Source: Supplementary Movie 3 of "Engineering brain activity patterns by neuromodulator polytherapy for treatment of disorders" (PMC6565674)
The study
The authors image neuronal activity across the brain of zebrafish larvae with a fast light-sheet microscope, in a model of human Dravet syndrome (a genetic epilepsy), and test how single drugs and drug combinations change functional connectivity between brain areas.

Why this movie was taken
It is part of the description of the untreated model, before drug screening. It is the first of two examples of a homozygous scn1lab s552 mutant (loss of a voltage-gated sodium channel; sibling controls are in other movies). The larva, 5 days old, is held in agarose, neither anaesthetised nor paralysed. All neurons express the calcium sensor GCaMP5G. One z-plane of the brain is shown: grey is the fluorescence image; in the matching figure, colour marks supervoxels (about one cell body each) with significant change in fluorescence (ΔF/F). The colour bar has no numbers. The movie begins at presentation of the light stimulus, two 500 ms white light pulses separated by 1 s. No clock or scale bar is printed; the displayed frame interval is not stated.

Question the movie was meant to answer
Does neuronal calcium activity in the mutant brain change after the light stimulus, and if so where, when and for how long?

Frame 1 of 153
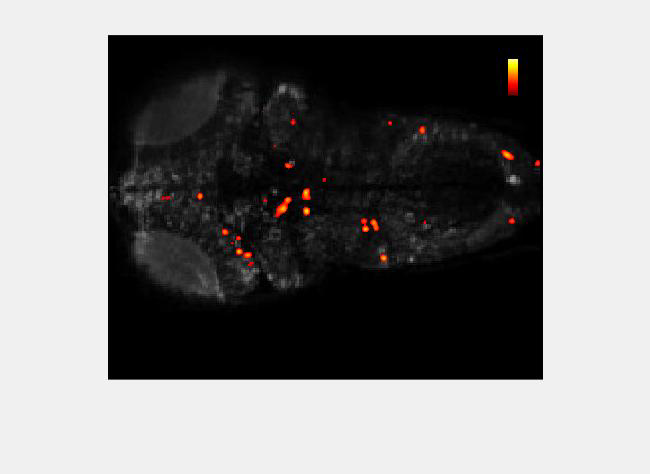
The system is the brain of a living larval zebrafish, seen from forebrain between the eyes, through midbrain, to hindbrain and the start of the spinal cord. When a neuron fires, calcium enters through voltage-gated channels and GCaMP5G brightens, so each marked supervoxel reports roughly one cell body with raised activity, smoothed by the sensor's slow kinetics. Normally a flash excites the retina, whose ganglion cells drive the tectum and pretectum, and inhibition keeps the response brief and local. This mutant lacks scn1lab, a sodium channel related to Nav1.1. In mammals, Nav1.1 loss mainly weakens inhibitory interneurons, so a similar loss of restraint is a plausible guess here. The light pulses test whether activity spreads or outlasts the stimulus.

At stimulus onset most of the brain is quiet. About two dozen small spots are active: a row of cells behind one eye, a stronger group near the midline of the midbrain, a cluster in the hindbrain on the same side as that row, and a few isolated cells farther back. This sparse, lopsided pattern is not a brain-wide discharge. It is probably mostly ongoing spontaneous firing, since calcium signals lag spikes, but without an earlier baseline a very early light response cannot be excluded.

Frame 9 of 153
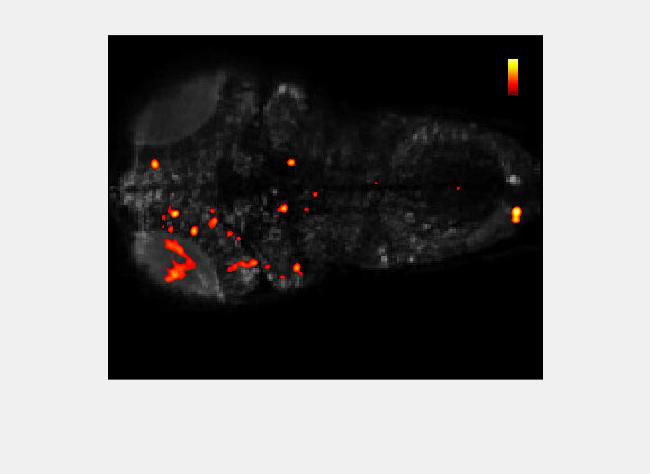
Neurons keep firing in small, changing groups, and then one side of the front brain becomes active abruptly. A few cells near the midbrain midline stay active through most of the interval, which fits ongoing firing better than a flash response, while hindbrain clusters flare and fade, mostly on one side, and are silent by the end. Within about one frame, a broad patch appears inside one eye, together with scattered forebrain cells beside it and a band of cells behind it.

Retinal neurons responding to light could explain the eye patch, but the other eye stays silent. Zebrafish optic axons cross to the opposite tectum, so direct visual drive should recruit the far side, where little new activity appears. The same-side pattern therefore suggests a local burst, or a twitch of this unparalysed eye changing its fluorescence. Reduced inhibition could favour such a burst, but activity is not brain-wide.

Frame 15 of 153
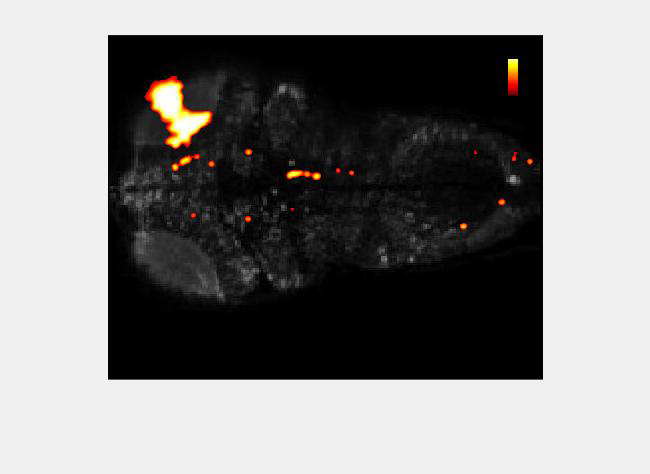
The brain falls almost silent and then a second abrupt event comes, this time on the opposite side. The first eye patch and its neighbouring forebrain spots vanish within one frame. A small midbrain cluster near the midline flares until frame 11, and lateral hindbrain cells flare at frame 10 and again weakly at frame 12, leaving only one or two active spots by frames 13 and 14. The other eye then develops a much stronger patch, with a short row of forebrain cells beside it and a row along the midbrain midline on the same side.

The switch of sides argues against a fixed one-sided focus. Alternating eye signals that outsize any single cell and, in the first eye, disappear at once fit small eye movements better than retinal firing, though an unknown frame interval leaves this open. The tectum opposite the newly active eye stays nearly silent, so strong visual drive is unlikely. The midbrain row could be neurons firing with a movement, but this is a guess. The near-silence shows that the mutant brain is not in sustained seizure here.

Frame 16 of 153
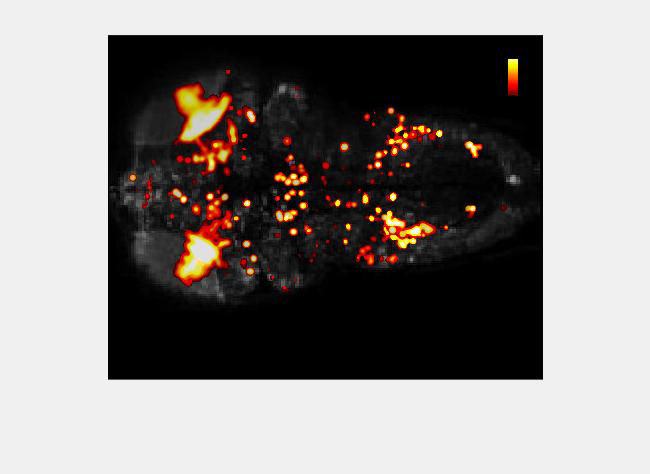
The mutant brain switches within one frame from near-silence to a widespread, bilateral burst. About 50 separate groups light up behind the eyes, against about ten one frame earlier. Both eyes now carry strong patches with active cells beside them, the midbrain row has become a cluster spanning the midline, and paired groups fire in the lateral hindbrain, slightly more on the side of the eye that lit up in frame 9. Farther back, two small clusters are active, one on each side. The anatomical background never changes in this movie, so it cannot exclude tissue movement; separate, cell-sized groups far from the eyes are still hard to explain by movement alone, although eye rotation could contribute to the patches.

The one-sided eye signal of frame 15 now looks like the leading part of this bilateral event, not a simple switch of sides. The lateral tectum stays mostly quiet, which weakens a purely visual explanation. Linked midbrain and hindbrain firing suggests a motor command, such as an attempted swim or eye movement. Weakened inhibition may widen it, but one frame cannot distinguish this from the onset of a seizure-like discharge.

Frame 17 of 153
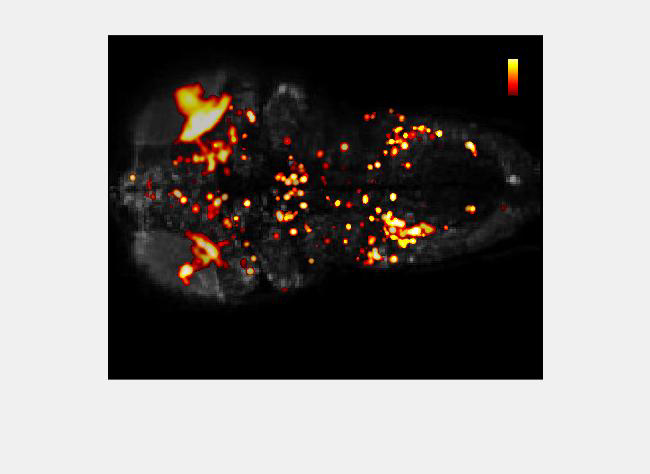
The bilateral burst holds across most of the mutant brain but does not spread. The midbrain midline cluster, both lateral hindbrain groups and the paired clusters farther back keep nearly the same active cells. Because GCaMP5G signals outlast spikes, this could be continued firing or slowly clearing calcium. Some local change continues: a small outer hindbrain group, on the side with the stronger hindbrain firing, brightens, while a few cells in the opposite group dim.

The main loss is in the eye that lit up in frame 9. Its patch shrinks to an irregular remnant and the weak signal toward the neighbouring forebrain fades, while the eye that led the event in frame 15 is almost unchanged. Such a sharp one-sided drop, while brain cells stay bright, suggests that the eye signal is separate from the neuronal burst and probably includes eye movement. The lateral tectum remains mostly quiet, so the burst, though synchronous enough to be seizure-like, stays restricted to particular groups.

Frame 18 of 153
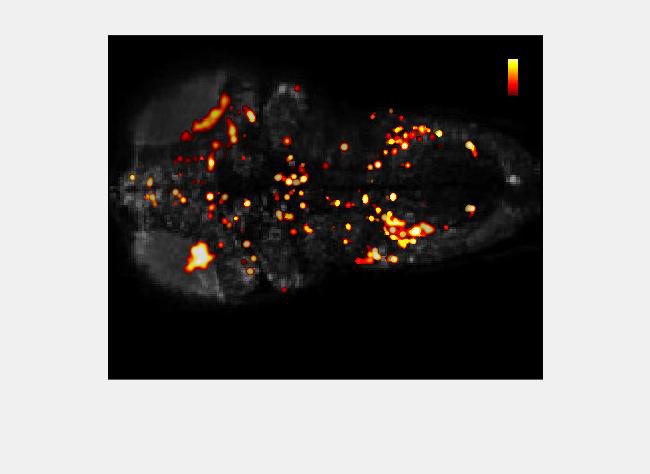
The neuronal burst begins to thin out but keeps its core. The same cells persist in the midbrain midline cluster, the stronger lateral hindbrain group and the paired clusters farther back, while many faint single cells between midbrain and hindbrain drop out and the weaker hindbrain group shrinks slightly. Losing mostly weak cells could mean firing that has slowed while calcium clears, but the activity marks themselves are turning translucent without losing the hue of a large ΔF/F, so part of the fading is probably in the display. Recruitment has not ended everywhere, because a few cells near the front of the forebrain brighten and the outer hindbrain group extends slightly forward.

The eyes change separately. In the eye that led in frame 15, the broad patch collapses to a thin band along the inner margin, and nearby forebrain signal falls with it, while in the eye that lit up in frame 9 the remnant becomes a compact, bright patch. Such rapid reshaping, especially a signal along an edge, strengthens the case for eye movement, although retinal activity may contribute. The forebrain spots beside the eye may share this artefact. The tectum stays mostly quiet, so the seizure-like burst still spares part of the brain.

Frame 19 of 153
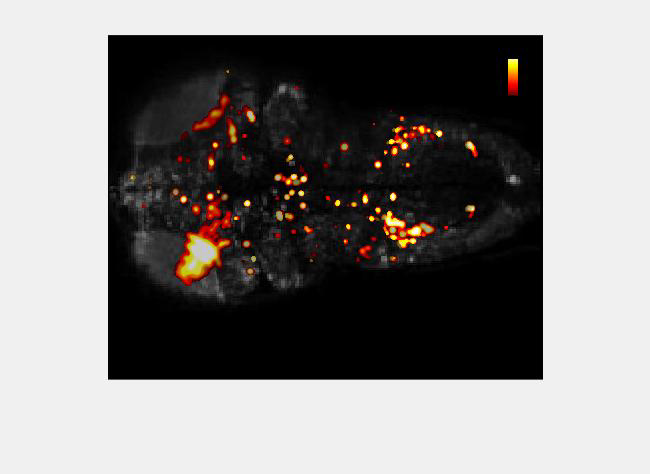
The burst keeps thinning through most of the brain while one eye and the tissue beside it flare again. The midbrain midline cluster, the main lateral hindbrain groups and the paired clusters farther back keep much the same cells, which could be calcium slowly clearing after firing or firing that continues. The outer hindbrain group that had been extending forward fades to a dim remnant, and the cells at the front of the forebrain nearly vanish, so their late recruitment was brief.

The eye that lit up in frame 9 regains a large, intense patch, and weaker signal now runs from its inner edge obliquely toward the forebrain midline. That continuous strip could include activated neurons or retinal axons, but the patch and strip return to much the same shape as at frame 16, as expected if the eye turned back to an earlier position, so shared eye and tissue movement is at least as likely. In the eye that led in frame 15, the band only dims slightly, so the eyes still change independently. The opposite tectum stays quiet, again arguing against strong visual drive, and no renewed brain-wide recruitment follows.

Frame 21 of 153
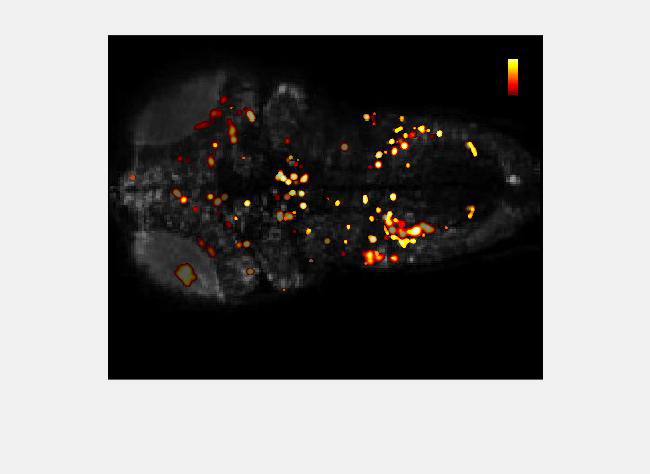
The mutant's forebrain-side signal collapses while part of the hindbrain becomes active again. The outer hindbrain group on the more active side, only a dim remnant in frame 19, rebuilds over two frames into a bright cluster, and a few cells light up at a similar outer position on the opposite side. Calcium clearance alone cannot brighten a fading group, so these neurons have probably resumed firing, and the earlier picture of a burst simply decaying needs that correction. The midbrain midline cluster and main hindbrain groups hold steady, as faint cells between them drop out. Repeated motor or sensory feedback drive to the hindbrain is one guess.

The large eye patch splits and then shrinks to a small outer spot, and the strip toward the forebrain vanishes with it, leaving a few separate cells. This shared, rapid loss favours movement over axonal or neuronal calcium for most of that strip. The tectum stays mostly quiet, so activity remains regional.

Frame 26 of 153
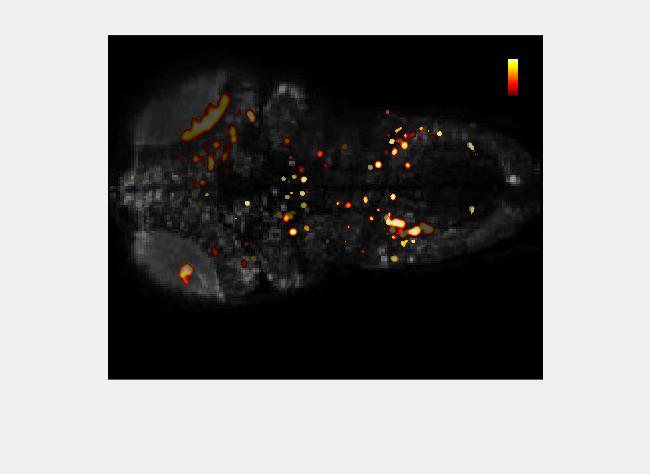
The burst appears to wind down, and the hindbrain's renewed activity proves brief. The outer hindbrain group on the more active side holds until frame 23 and then shrinks by about three-quarters, and its few opposite partners drop out. The midbrain midline cluster holds until about frame 23, then breaks into scattered cells, while the paired clusters farther back shrink to dots. How much of this is neurons falling silent is uncertain, because the marks become translucent while the midbrain cells keep or increase the hue that signals a large ΔF/F. The significance measure may be falling, for instance because the burst inflates the reference variance, rather than calcium simply clearing. The main lateral hindbrain group on the more active side stays most prominent and is probably still firing or was driven harder.

The eye that led in frame 15 flares abruptly at frame 23, with signal in the adjoining forebrain, then narrows to a band along its inner margin, revisiting the shapes it had between frames 16 and 18. No new midbrain or hindbrain burst accompanies it. This return to the same shapes favours repeated eye movement, though retinal activity remains possible. This fresh flare is already translucent, which confirms that opacity does not follow the age of the signal. The discharge has thinned without spreading brain-wide.

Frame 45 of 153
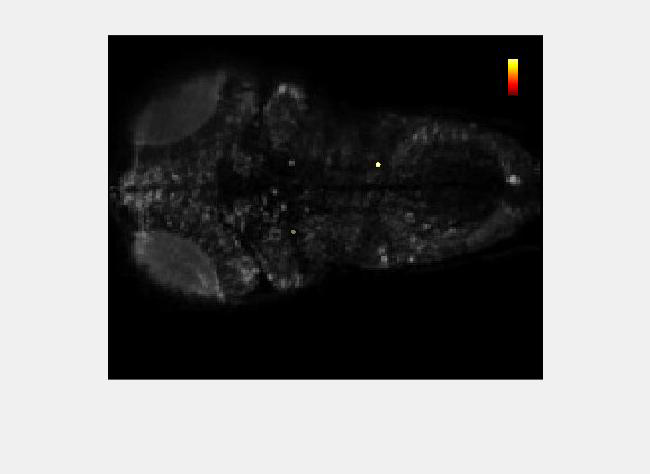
The marked activity falls almost to nothing, but this need not mean that the mutant brain is silent. First the eye that lit up in frame 9 flares again at frame 29, with signal running into the nearby forebrain, but both eyes are blank by frame 30, which again fits eye movement. The outer hindbrain group on the more active side then relights at frames 31 to 33 while the main lateral group beside it shrinks, so the renewed activity I called brief in frame 26 actually recurs.

Between frames 33 and 34 most remaining cells drop out together; by frame 35 only small scattered cells remain, and by frame 39 just two. The last midbrain cells go out with the hue of a very large ΔF/F and low opacity, shrinking rather than cooling. Neurons whose calcium was clearing should pass back through weaker values, so a loss of statistical significance against a reference raised by the burst is the likelier reason. Synaptic depression or potassium-driven hyperpolarisation could still add to a real lull, but this interval cannot show it. One anterior hindbrain cell is marked through most of the interval, though it shrinks almost to nothing at frame 40, and a lateral hindbrain cell and a midbrain cell reappear late, so some neurons are probably still active. Whether the discharge has ended is therefore not established here.

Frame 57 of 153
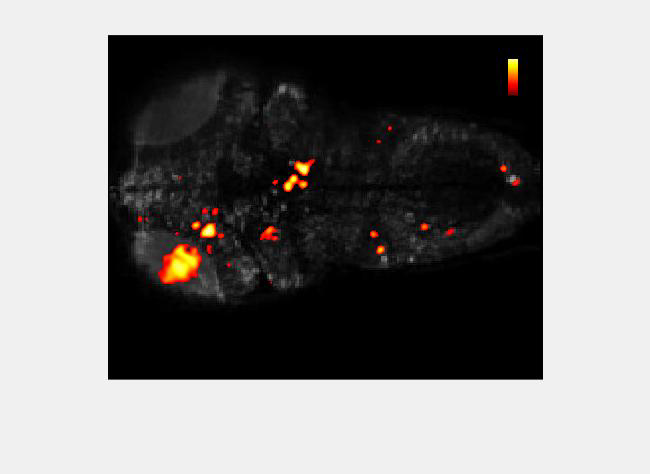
Marked activity returns to the mutant brain all at once, and a midbrain core then grows. The last spots fade out by frame 50, and at frame 51 about nine small groups appear together in forebrain, midbrain and hindbrain, with full opacity again. So simultaneous a return suggests that the reference for significance recovered, so it does not show neurons waking from silence. The growth that follows is better evidence of physiology: two cells just beside the midbrain midline are joined over the next six frames by neighbours, extending the group backward and outward on the same side, which fits local recruitment; reduced inhibition could help. Hindbrain recruitment is sparser and less stable: lateral cells turn over, and a cluster near the spinal cord flares at frame 55 and has largely faded by frame 57.

Between frames 55 and 57, one eye and adjoining forebrain cells light up abruptly on the side opposite the midbrain core, with a small midbrain group on the eye's own side. The core's growth precedes the eye signal, so the eye probably did not start this episode. A motor command followed by eye movement is plausible, but unproven. The lateral tectum stays mostly quiet, arguing against strong visual drive.

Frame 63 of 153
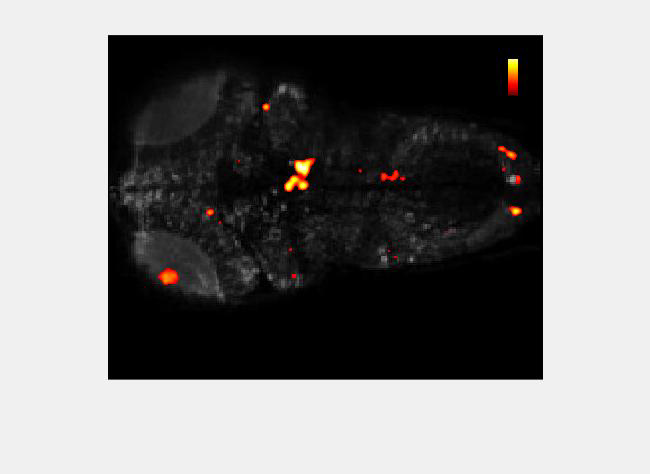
The midbrain core settles into steady firing and stops recruiting. The same few cells beside the midline stay active in every frame and brighten slightly toward the end, so calcium is being replenished, not just clearing. They persist as the eye signal fades, so the core does not depend on it. Recurrent excitation or intrinsic pacemaking could sustain them, while remaining inhibition probably confines them.

Around the core, activity turns over. The midbrain group on the active eye's side is gone by frame 59, and lateral hindbrain cells flicker out. From frame 61, cells near the spinal cord light up on both sides, and a dim row joins near the hindbrain midline at frame 63; motor recruitment is one guess.

The eye patch shifts outward, then shrinks over several frames. Eye drift or fading retinal calcium could explain this. Forebrain cells beside it fade by frame 59 and others light up by frame 60 while the patch stays bright, so some probably fire independently, which weakens my earlier artefact reading for them.

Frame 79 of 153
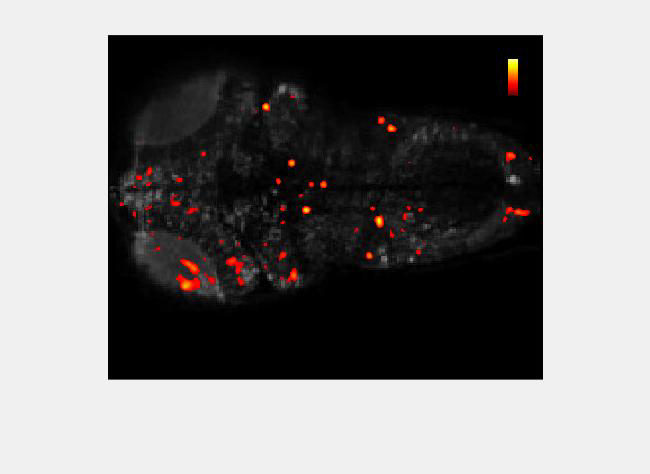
The midbrain core shuts down piecemeal, and a broader, weaker recruitment then appears after it has gone. The core loses cells by frame 66, breaks into separate spots by frame 71, and leaves one bright cell near the midline by frame 74, so the steady firing I described at frame 63 was temporary. Synaptic depression or slow potassium currents could end it. One lateral midbrain cell on the core's side stays active throughout, probably firing on its own.

Meanwhile, small groups take brief turns: cells near the spinal cord flare at frame 71, then a lateral hindbrain group at frame 74. Between frames 76 and 79, the same eye lights up again, with tissue behind it, same-side lateral midbrain, forebrain on both sides and many hindbrain cells. With the core already dispersed, it is unlikely to drive this event, which weakens my motor-command idea. Tissue movement may add weak spots near the eye, but some hindbrain and forebrain cells were active beforehand, suggesting genuine recruitment, still far from brain-wide.

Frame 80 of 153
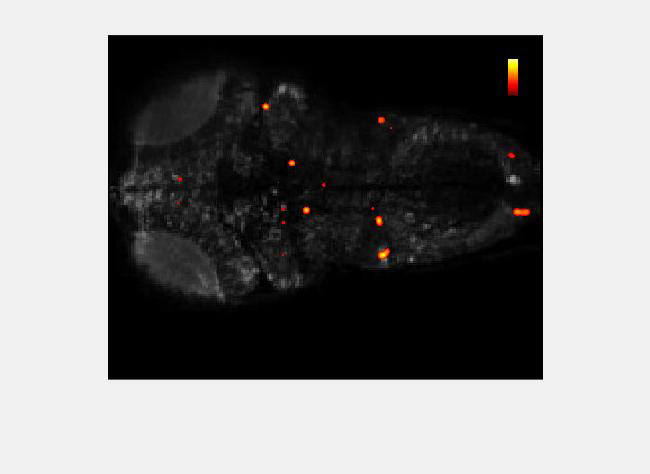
Most of the broad recruitment seen at frame 79 disappears in one frame, leaving a sparse set of individually active neurons. The eye patch, the tissue behind it, the same-side lateral midbrain signal, nearly all the forebrain spots and most weak hindbrain spots drop out together. Several compact bright cells in the midbrain and hindbrain, including the lateral midbrain cell on the core's side, barely change. GCaMP5G clears slowly, so such a synchronous loss beside steady neighbours fits a brief eye or tissue movement better than many neurons falling silent, although the significance threshold and unknown frame interval leave this open. My reading at frame 79 of genuine recruitment was therefore probably too strong for many of those spots.

Real turnover continues in the hindbrain. On the active eye's side, one lateral cell goes quiet while a small bright group just behind it lights up. A nearby cell stays in place, so this is probably new firing rather than displacement.

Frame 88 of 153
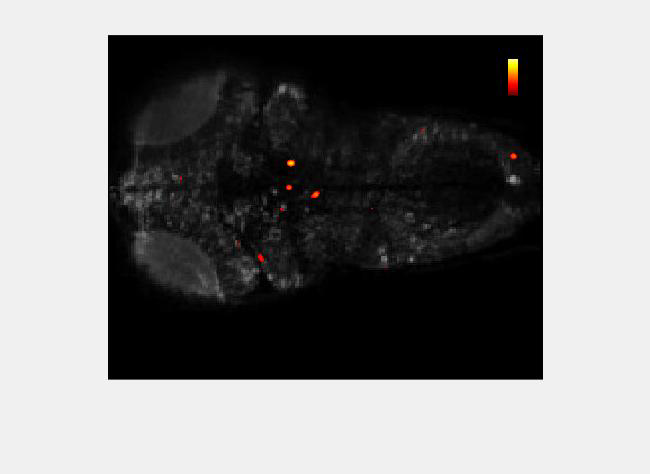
The hindbrain produces a brief burst on both sides, which ends without becoming a wider discharge. The lateral group on the recently active eye's side, already firing at frame 80, enlarges by frame 83 as a matching group brightens opposite. Growth around already active cells, with both eyes silent, favours real firing over eye movement; shared or commissural drive probably couples the sides. By frame 85 one group has vanished and the other is a remnant, a fast drop for GCaMP5G that the threshold may exaggerate.

At that moment a weak midbrain cluster appears on the active eye's side with a spot at that eye's edge, and is gone by frame 87. This could be brief recruitment or tissue movement, so it does not show that the burst spread forward. One cell beside the midbrain midline stays bright throughout, while the lateral midbrain cell I thought was firing on its own falls silent. Other near-midline cells take turns, so the brain returns to sparse activity rather than sustained seizure.

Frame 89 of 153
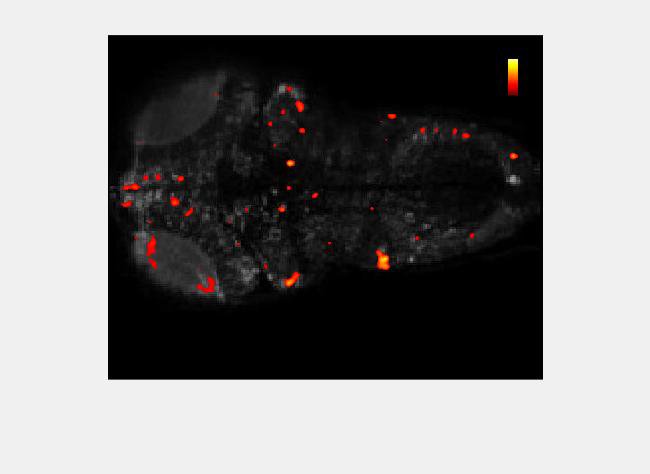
The mutant brain goes from a few firing cells to scattered, bilateral recruitment within one frame. Forebrain cells light up on both sides of the midline. The outer margins of the lateral midbrain, probably tectum and mostly quiet until now, become active on both sides, more strongly on one. On that stronger side a compact lateral hindbrain group flares brightest of all, from no marked activity one frame earlier, while a row of single cells lights up in the opposite hindbrain.

The eye on the stronger side gains signal only at its front and rear edges, a pattern that fits slight eye rotation, and movement could also produce false spots along the midbrain's bright rim. One near-midline cell keeps most of its brightness, which argues weakly against a shift of the whole brain, but the fixed background image cannot test this. The strong hindbrain group is compact, far from the eye and in a region that has flared before, so it is probably firing. Shared motor or arousal drive is a guess. As frame 80 showed, persistence will be the test.

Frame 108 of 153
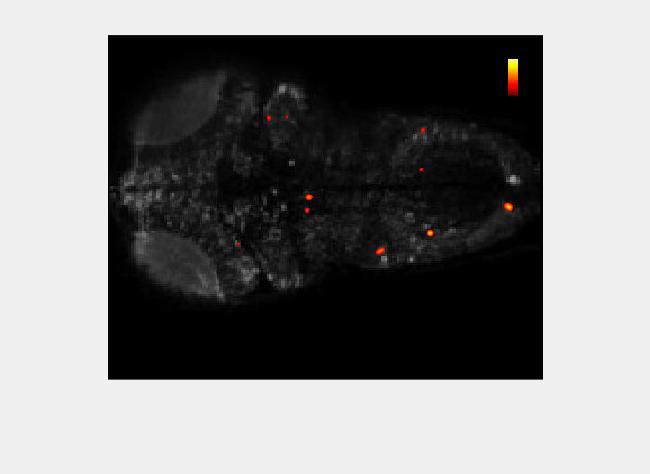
The mutant brain drops back from broad recruitment to sparse local firing, and one lateral hindbrain group bursts repeatedly, with its opposite partner following. By frame 92 the eye-edge signal, the lateral midbrain rims and nearly all the forebrain spots are gone, so much of frame 89's spread fails the persistence test and was probably movement or very brief firing. The strong hindbrain group passes it: it roughly doubles by frame 91, is silent by 95, flares again at 99 and is silent by 101. A matching outer group on the other side peaks at frame 93, about two frames after the first side, and flares again at 99, which suggests shared or commissural drive. A cell just ahead of the main group is active from about frame 94 to 102, so it starts before the second flare. Both eyes are blank throughout these later flares, which favours real firing. Local excitation followed by synaptic depression or slow potassium currents could produce such repeats.

The long-active near-midline midbrain cell fades between frames 103 and 105, so its firing probably stopped. A lateral midbrain group opposite the hindbrain focus flares at 105 and fades by 108, leaving only a few scattered cells and no sustained discharge.

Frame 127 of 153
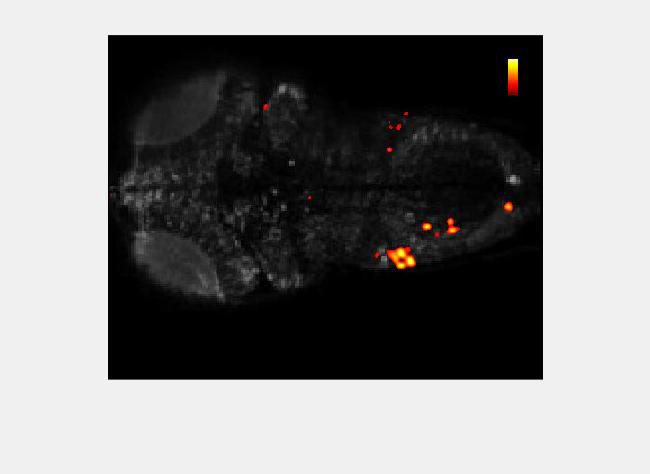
The mutant's hindbrain keeps switching between small groups, ending with a strong burst from one lateral group. Cells near the spinal cord, already active on one side, are recruited on both sides of the midline by frame 111, most strongly on the first side at frames 114 to 116, and have nearly all faded by 121. Paired activity there could reflect shared motor drive, but swimming was not recorded.

Two cells beside the midbrain midline fire together around frames 108 to 111, one lapses until 114, and they are active together again from 115 to 124, before one goes silent and the other nearly vanishes at 127. A lateral midbrain group on the opposite side stays active from about frame 110. Outer hindbrain cells opposite the earlier repeating focus flare first, at frame 125, and then that focus, which had shown only small flares near frames 109 and 117, becomes a compact, bright cluster by 127 as the opposite cells fade. More medial cells on its side light up as well. Both eyes are blank in these last frames, apart from a weak patch in one eye much earlier at 115, so this is probably genuine firing, and the sequence suggests that the two sides are loosely coupled. Weakened inhibition may favour such bursts, but something still confines them.

